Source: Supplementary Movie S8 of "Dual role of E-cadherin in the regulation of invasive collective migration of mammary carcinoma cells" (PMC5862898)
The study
The authors film 4T1 cells, a highly metastatic mouse mammary carcinoma line, in culture and in mice, and test what the cell-cell adhesion protein E-cadherin does in their contacts, migration and invasion.

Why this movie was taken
It compares control cells with cells in which E-cadherin is stably knocked down by shRNA. There are two panels, labelled in the frames: 4T1-shCon (control) on the left and 4T1-shEcad (knockdown) on the right. The two populations were seeded separately on dishes coated with 10 µg/ml fibronectin, and filming began 24 h after seeding. Imaging is phase contrast with a 10x/0.3NA objective; there is no fluorescent marker, so grey levels do not report E-cadherin. One frame every 5 min for 8.25 h; the printed clock runs from 0 to 495 min. Scale bar 10 µm.

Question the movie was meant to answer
Does reducing E-cadherin change the shape of 4T1 cells, how they contact and separate from their neighbours, or how they move, and if so, how?

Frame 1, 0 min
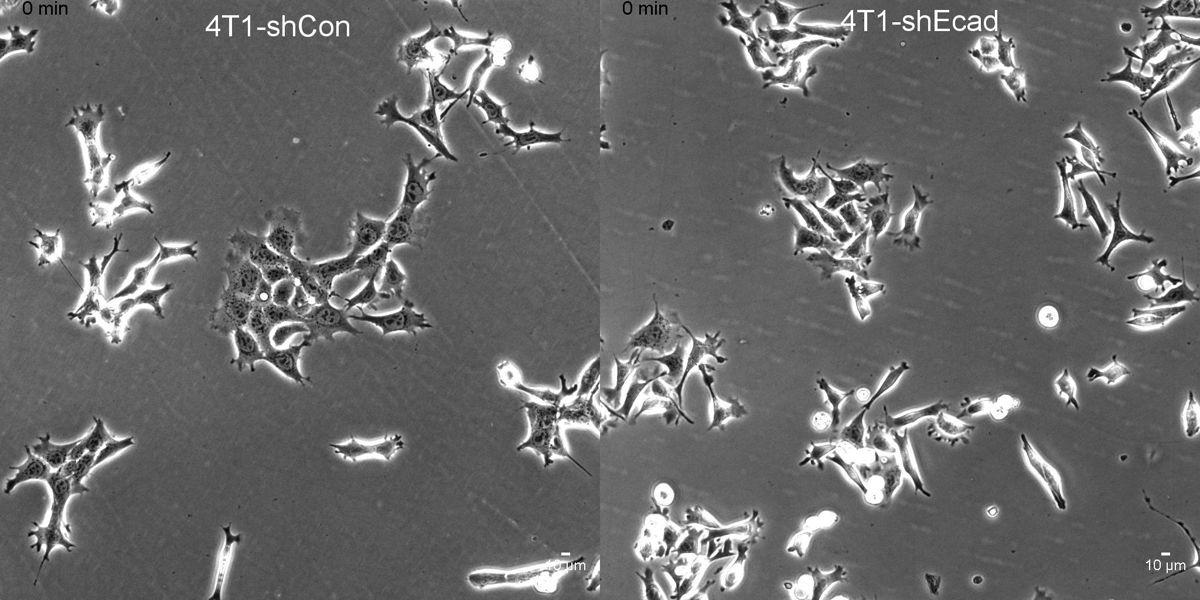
4T1 carcinoma cells grip the fibronectin coat through integrins and pull themselves along by actin-driven protrusion in front and myosin-driven retraction behind. Where two cells touch, E-cadherin molecules on facing membranes bind each other and, through catenins, couple the two actin cortices. In other epithelial cells this coupling holds neighbours together and tends to restrain protrusion at the contact. 4T1 cells are highly metastatic yet retain E-cadherin, as many invasive carcinomas do, and other work finds their junctions dynamic and unstable (PMC11391819), so the knockdown asks what that adhesion still does as they crawl.

After 24 h, both populations have attached and polarised, and both contain groups. The control cells form one broad central island in which flattened cells abut with few gaps and spread thin lamellae from the free rim, although other control cells are spindly and loosely grouped. The knockdown cells also gather, but many are narrow and tapered, with clear gaps between bodies and contacts often limited to tips or short stretches of flank. This fits weakened lateral adhesion. Sparser plating does not explain it, since knockdown cells cover slightly more of their field (about 25% against 21%), though local density could still contribute. Round, bright cells, more numerous in the knockdown field, are probably dividing, poorly attached or dying. Whether the knockdown contacts are short-lived, or the cells faster, cannot be judged from one frame.

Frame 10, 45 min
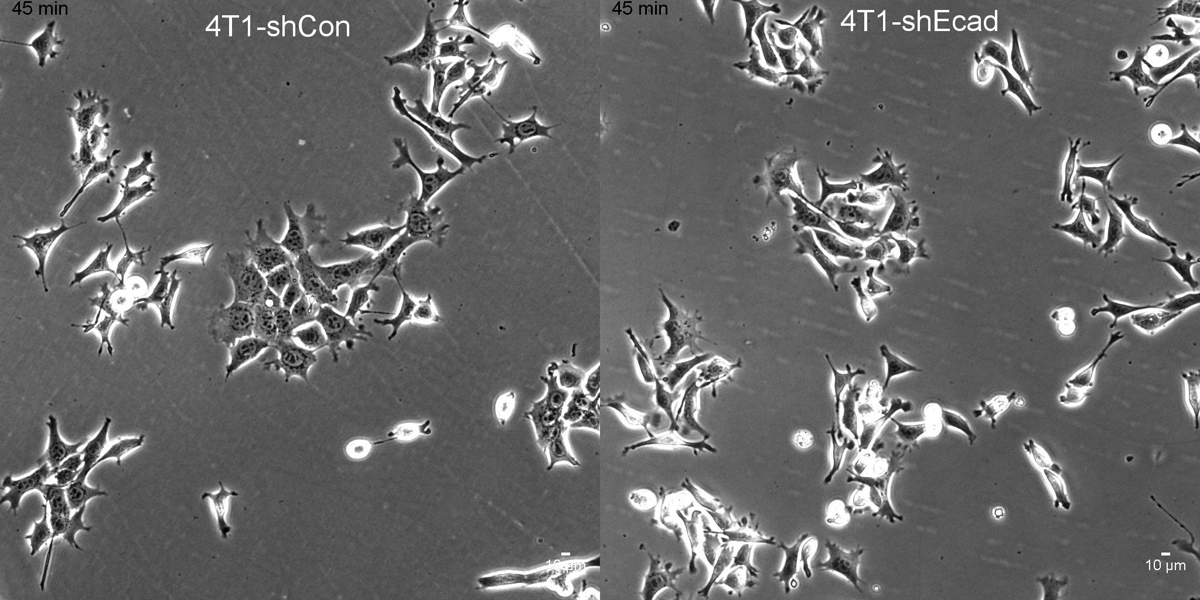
Both populations remodel their contacts within minutes, but the control island holds together better. Its central cells shift and change shape while staying broadly apposed, as expected if cadherin junctions slide and reform under actomyosin tension. Control adhesion is not permanent, though: a pair at the island's edge pulls largely clear, loose cells nearby spread apart, and an isolated elongated pair, perhaps recent daughters, draws out into two bodies joined by a thin tether.

Knockdown cells do not simply scatter. In the left-hand cluster, bodies stretch into long spindles and rearrange around persistent gaps, and a peripheral cell swings back against its neighbours. Two separate cells also meet by about 15 min and remain linked. Residual E-cadherin, other adhesion molecules or crowding could sustain such contacts.

One round knockdown cell becomes a doublet between 20 and 30 min, so at least some rounding is mitotic. Faster migration is not yet evident.

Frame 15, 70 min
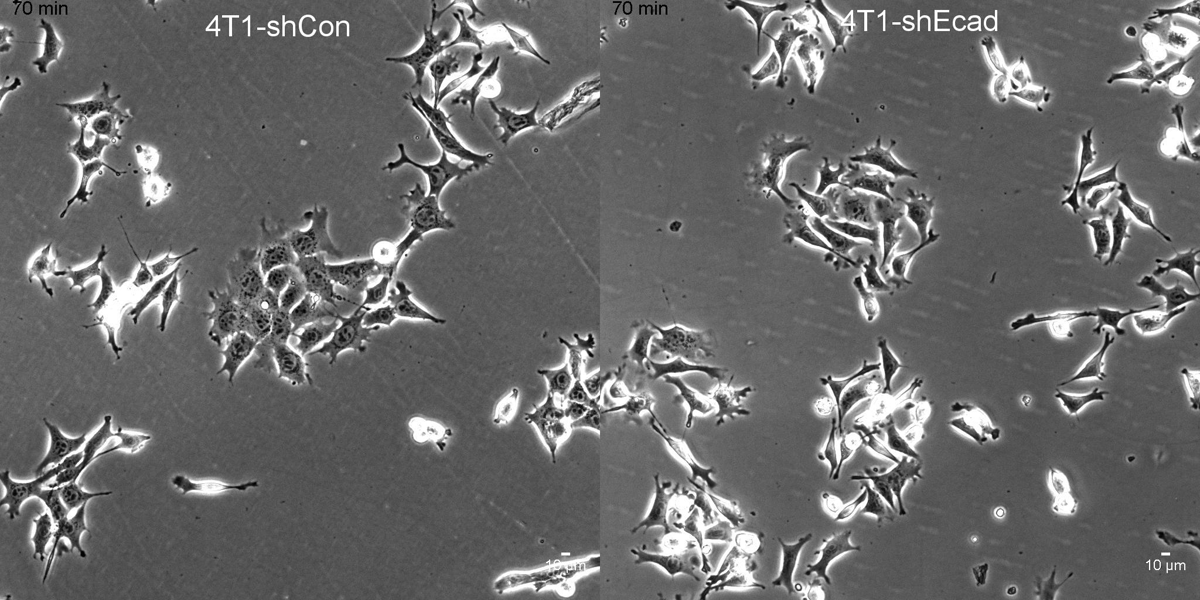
Knockdown cells now exchange neighbours quickly, making and loosening contacts by their tips. The spindle lying along the base of the left-hand cluster retracts an end, draws away from most of its neighbours by about 60 min, then stretches toward the cluster below and reaches it by 70 min. Beside it, a separate triangular cell links to the middle cluster by a slender process around 55 min and stays linked. Weak lateral adhesion probably lets actomyosin contraction peel a cell free, while fibronectin grip carries it on, though only one clear departure is seen.

Control cells show more recoil. The tethered pair snaps back into a compact doublet within about 5 min, and the pair at the island's edge moves back against it, so both apparent separations noted earlier were reversible. This fits retained adhesion under tension, but an intercellular bridge between daughters could also hold the doublet. One cell beside the island rounds by 60 min without leaving its neighbours, probably entering mitosis.

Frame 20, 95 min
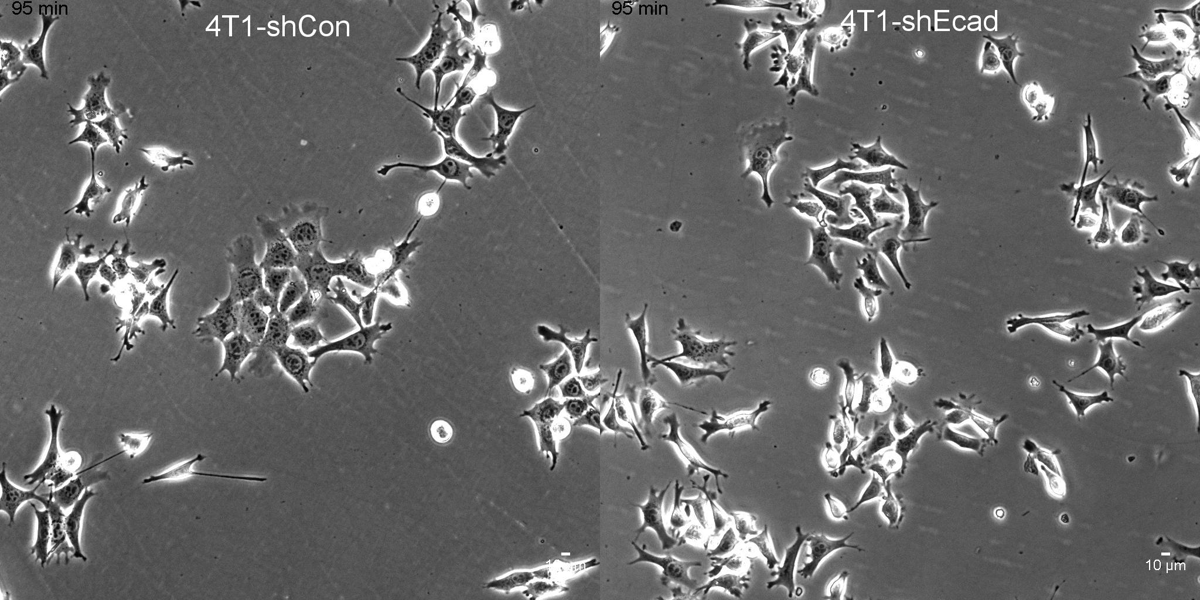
Knockdown cells can separate by stretching a contact into a thread. In the left-hand cluster, two abutting cells draw apart from 75 min, leaving a strand with a small loop; by 95 min it is roughly 50 µm long and barely joined, if at all, and the outer cell has become a spindle clear of its partner. Opposed traction on fibronectin probably outpulls the weakened junction, leaving a membrane tether. A broad cell beside the upper cluster also draws away, while the cluster stays grouped.

Control cells make tethers too, and one outlasts the knockdown strand: a cell stays strung to the lower-left group by a straight thread roughly 70 µm long, still attached at 95 min. A lone cell crawls off trailing a long, unretracted tail, so slow rear detachment does not require the knockdown. The main island stays packed, though gaps open on its flank nearest the chain. The bridging cell there rounds by 90 min but keeps thin links, probably entering mitosis.

An isolated, lobed control body becomes one smooth sphere by 90 min; if it is the earlier "doublet", it may have been a single cell, weakening the recoil argument.

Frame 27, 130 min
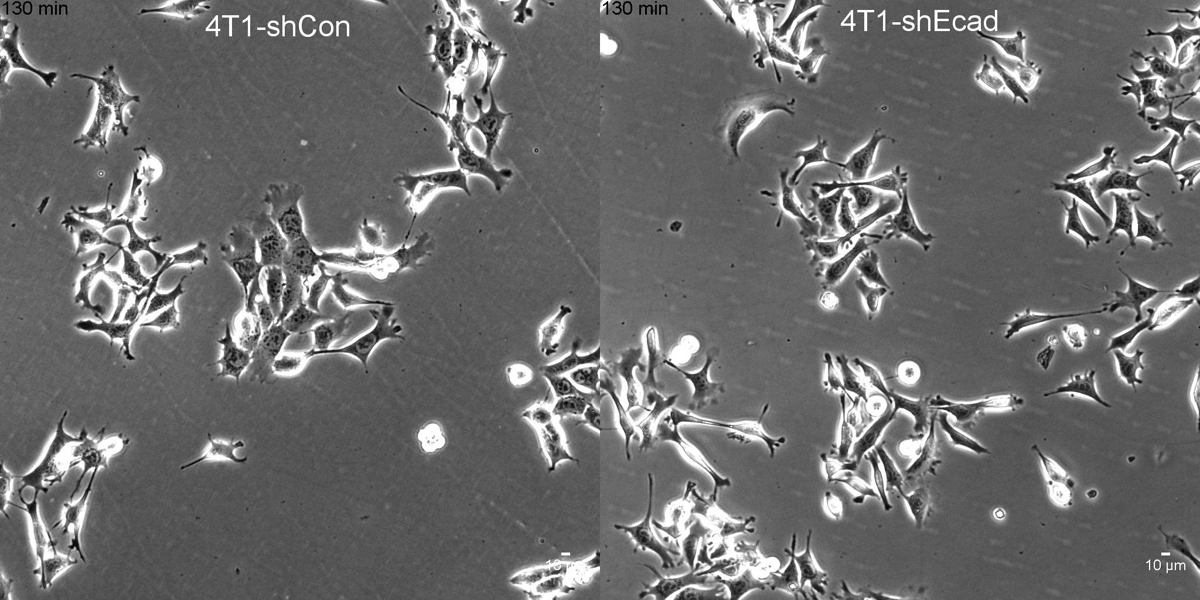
Control adhesion now looks less secure: cells in the main island narrow and elongate, and gaps open through its flank and lower part, although most still touch. Active protrusion and contractility can evidently strain junctions in E-cadherin-expressing cells too. A tether can also end in reunion: the cell strung to the lower-left group keeps its thread and lies against the group again by about 130 min. The bridging cell beside the chain divides at about 105 min, confirming the suspected mitosis, and its daughters spread against the chain; the island-edge cell that rounded at 60 min also becomes two by about 100 min.

Knockdown separation is also reversible. The spindle that left its partner reaches back and rejoins the left-hand cluster by about 120 min, mainly through a stretched process, probably using residual adhesion. The upper cluster opens around wider gaps, while the broad cell beside it becomes a crescent with its lamella facing away. One flattened cell rounds within 5 min, by 105 min, and is a doublet by 130 min.

The lone control cell's body moves toward its long process as that process shortens, so my "trailing tail" may have been an anchored front, or the cell reversed polarity. The isolated sphere becomes multilobed, suggesting blebbing or abnormal division.

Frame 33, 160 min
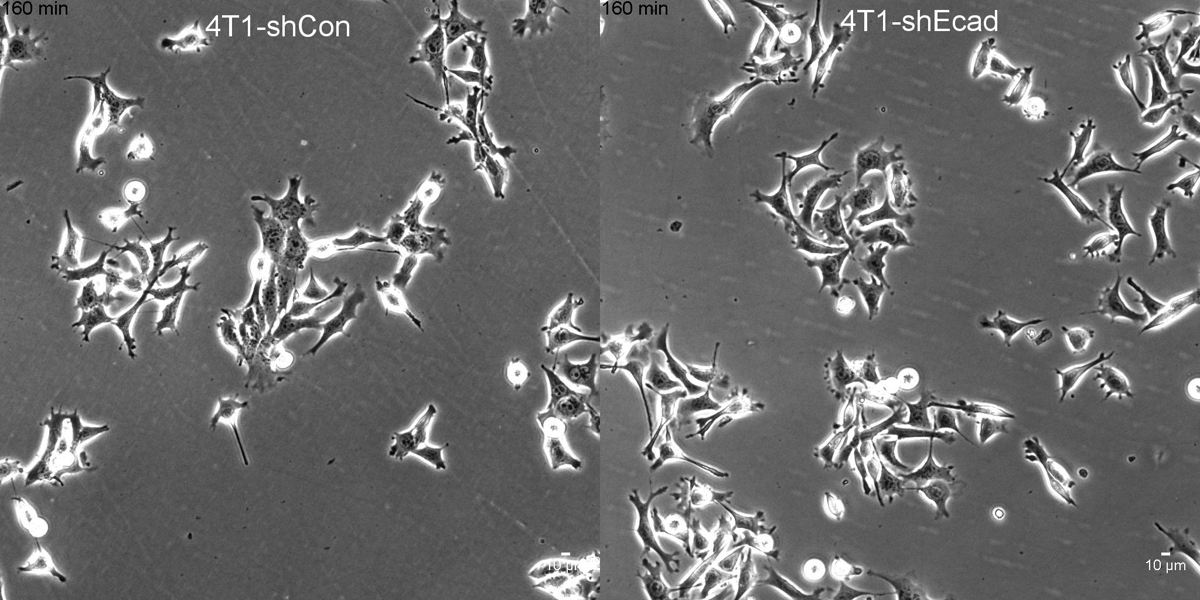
Control cells now exchange neighbours as well, so intact E-cadherin expression does not lock them into one group. A cell below the upper-right group detaches by 140 min and joins the chain beside the island within about 10 min. Another loses its link to the island's base, where its neighbour rounds up, touches an island cell again at 155 min and then separates. Mitotic rounding may have loosened that contact; the rounded cell stays beside the island and becomes a probable doublet by 155 min. The lone cell now polarises toward the island, its ruffled front leaving a thin tail.

Knockdown cells both part and regroup. The right-hand cluster opens into separated spindles, and a nearby cell loses its long stretched link between 145 and 150 min. The crescent does not return to the upper cluster it left; it turns its narrow end to the top group and touches it by about 145-150 min, exchanging one set of neighbours for another. The central cluster stays gathered around gaps. The difference is probably one of contact extent and stability rather than all-or-none adhesion.

The isolated control sphere spreads into what looks like a pair, now favouring division over simple blebbing.

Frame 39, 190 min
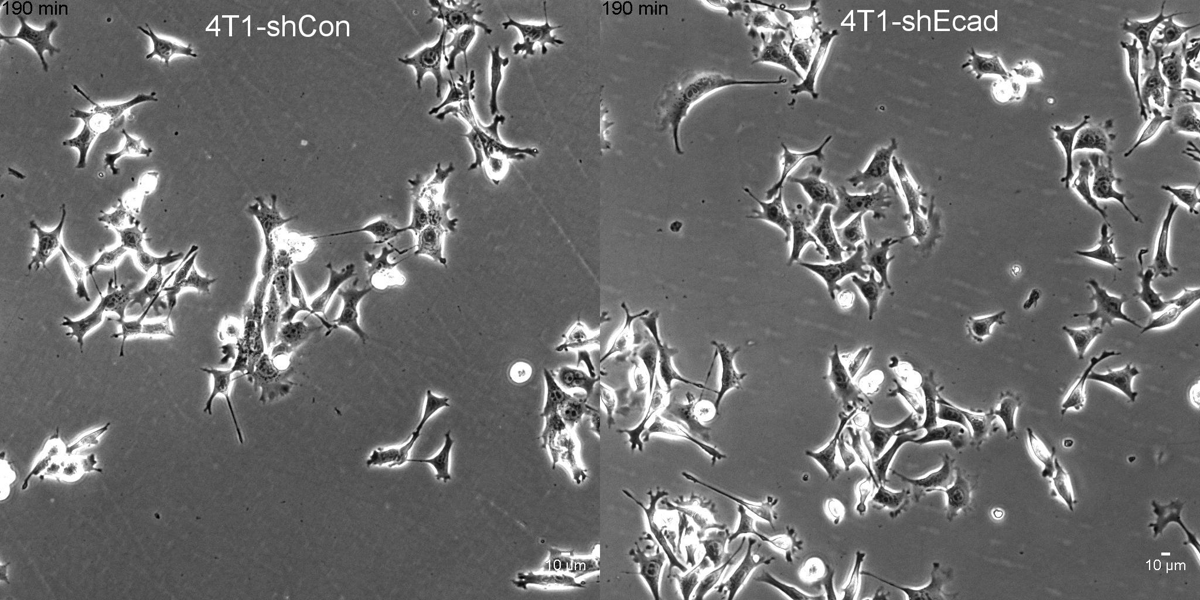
Knockdown cells continue to pull junctions into threads rather than parting cleanly. At the outer edge of the left-hand cluster, a cell narrows into a crescent and draws outward, and fine strands link it to its former neighbours by 180-190 min. The bright cell beside it rounds within about 5 min, by 185 min, perhaps entering mitosis and giving up contact area, so weak cadherin adhesion need not be the sole cause. The broad crescent below the top group likewise advances its lamella away while a long tail still reaches that group. Yet the right-hand spindles regroup, again showing that contact loss is reversible.

Control cells share this behaviour on a longer scale: the bridging cell's link to the island thins, as its island-side neighbours round by 165-170 min, to a straight tether about 65 µm long that still holds at 190 min, and an isolated trio stretches apart on slender processes. The lone control cell, however, reaches the island's base and stays in contact, its tail still behind it. Two cells on the chain divide: the one that joined it from the upper-right group is round by about 160 min and a doublet by 175 min, and the one that had left the island's base rounds by 165 min while hanging on the chain and is a doublet by 185 min.

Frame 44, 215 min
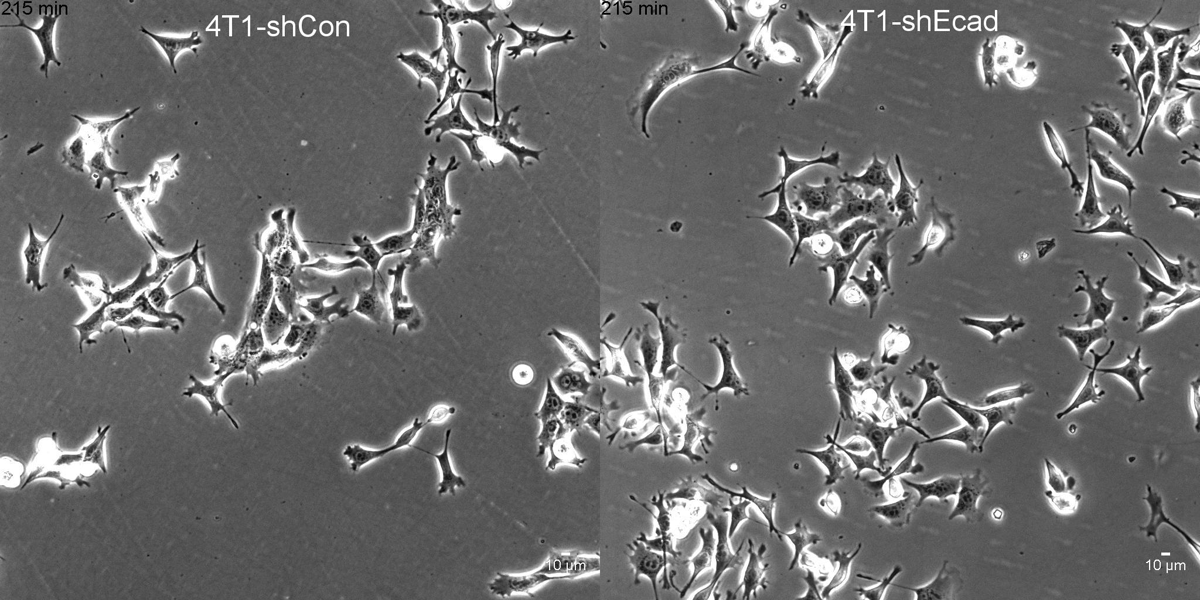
Control cells now rebuild contact between the island and the chain without giving up the tether. The thread is about 80 µm long at 200 min and, after anchoring cells at its island end respread, still runs taut at 215 min. Beside it, the recent daughters at the chain's base flatten and elongate by about 205 min, and cells from both sides extend into the gap, adding bridges of whole cells that meet mostly by their ends. Retained E-cadherin probably helps such meetings hold, although daughters respreading after mitosis would close gaps anyway. Control cells still separate: one leaves the left-hand group by about 210 min. The lone cell at the island's base shortens its tail.

Knockdown cells more often loosen at cluster margins. On the upper cluster's flank, a cell partly rounds by 195 min and draws away, its lamella still spread by 215 min. The left-hand crescent loses one strand by 200 min, but a beaded process reaches it, or nearly so, at 215 min; the rounded cell near it becomes a doublet by 210 min, so that rounding was mitotic. The crescent-shaped cell beside the top group stays linked as a neighbour stretches out along its tail. An upper-cluster cell rounds by 210 min without leaving, so rounding alone does not release cells.

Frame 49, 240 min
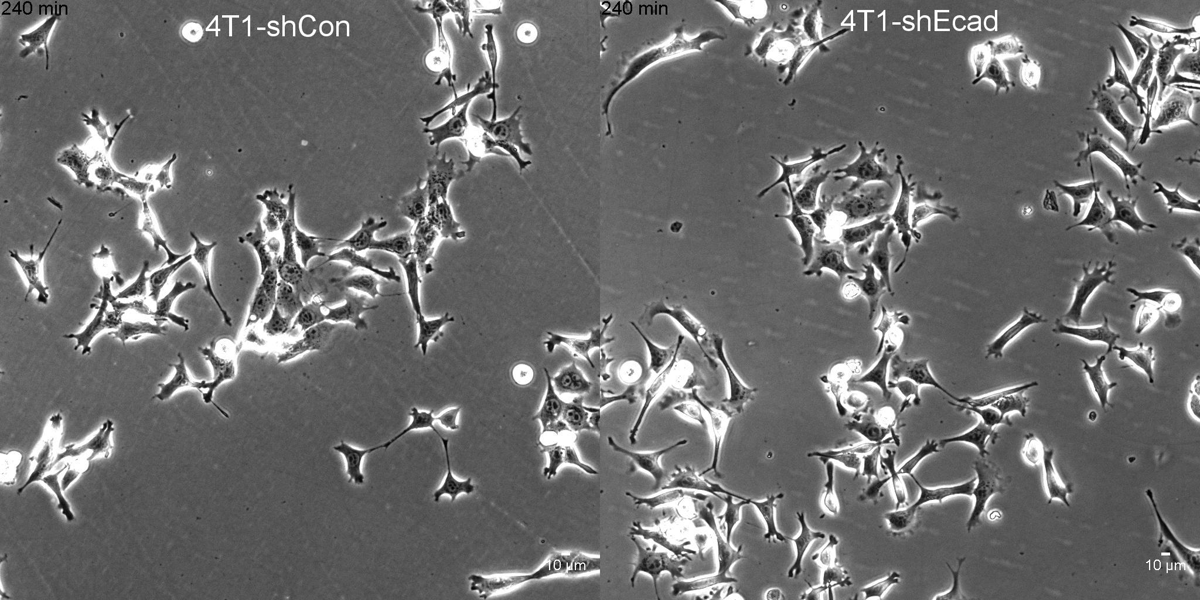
Knockdown cells can remain loosely joined after the body of a cluster opens, linking by their ends around empty space. In the left-hand cluster, one cell draws out from the base at about 220 min and stretches toward the cluster below. A nearby cell elongates, and by 235-240 min they and an arched neighbour form a broken ring, nearly end to end. Traction on fibronectin probably pulls the flanks apart while residual adhesion holds at the tips. A cell inside the ring rounds by 235 min but is elongated by 240 min, too brief for likely mitosis; contractile retraction fits better. The top-group crescent draws its tail clear by about 225 min and narrows, whereas the upper cluster's flank cell rejoins.

Control cells keep the island and chain joined by several bridging cells, with the thread still stretched between them at 225 min, even as the chain's lowest cell stretches outward without detaching. In the isolated trio, two bodies draw apart on a thread by 230 min. Three cells, one isolated and two in or beside the upper-right group, round by about 230 min and stay round, probably entering mitosis; apart from the rounding itself, neighbour loss cannot be credited to weak junctions there.

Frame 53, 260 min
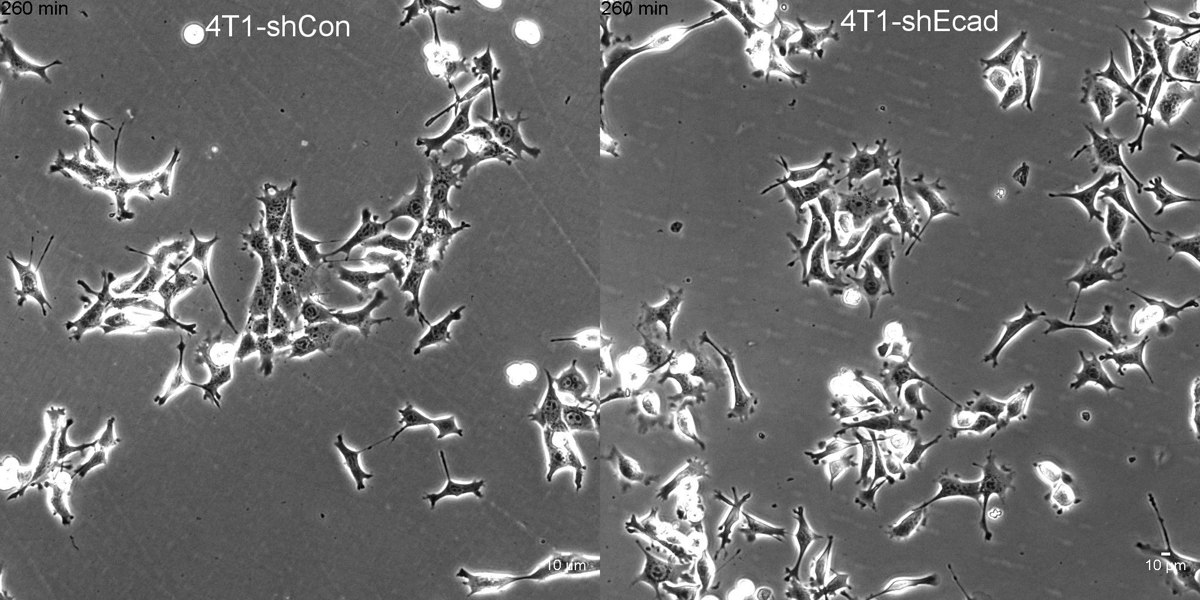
Knockdown cells now complete a separation: the broken ring in the left-hand cluster comes apart as its end-to-end contacts fail. The arched cell and the elongated cell beside it part by about 250 min; the first shortens toward the cluster while the second stays outside as a straight spindle. The base cell draws back its long process between 245 and 250 min and becomes compact. Contraction probably outpulls these small contacts, and the lost link lets each cell recoil. Elsewhere contact is regained or held by slender links: the crescent reaches back to the top group by about 255 min, and the central cluster stays tied to cells on its right by a straight thread. The round cell at the left-hand cluster's edge becomes a doublet by 245 min, so division also reshapes this group.

Control cells lose narrow links as well. The chain's lowest cell, still attached at 240 min, is free by about 255 min, the lower trio cell loses its tether, and the two left-hand groups separate. The island and upper chain stay joined. Two rounded cells by the upper-right group become doublets by 250-255 min, confirming mitosis, as does a longer-rounded sphere near the right-hand group by about 255 min; the isolated sphere rounded at 230 min is still single.

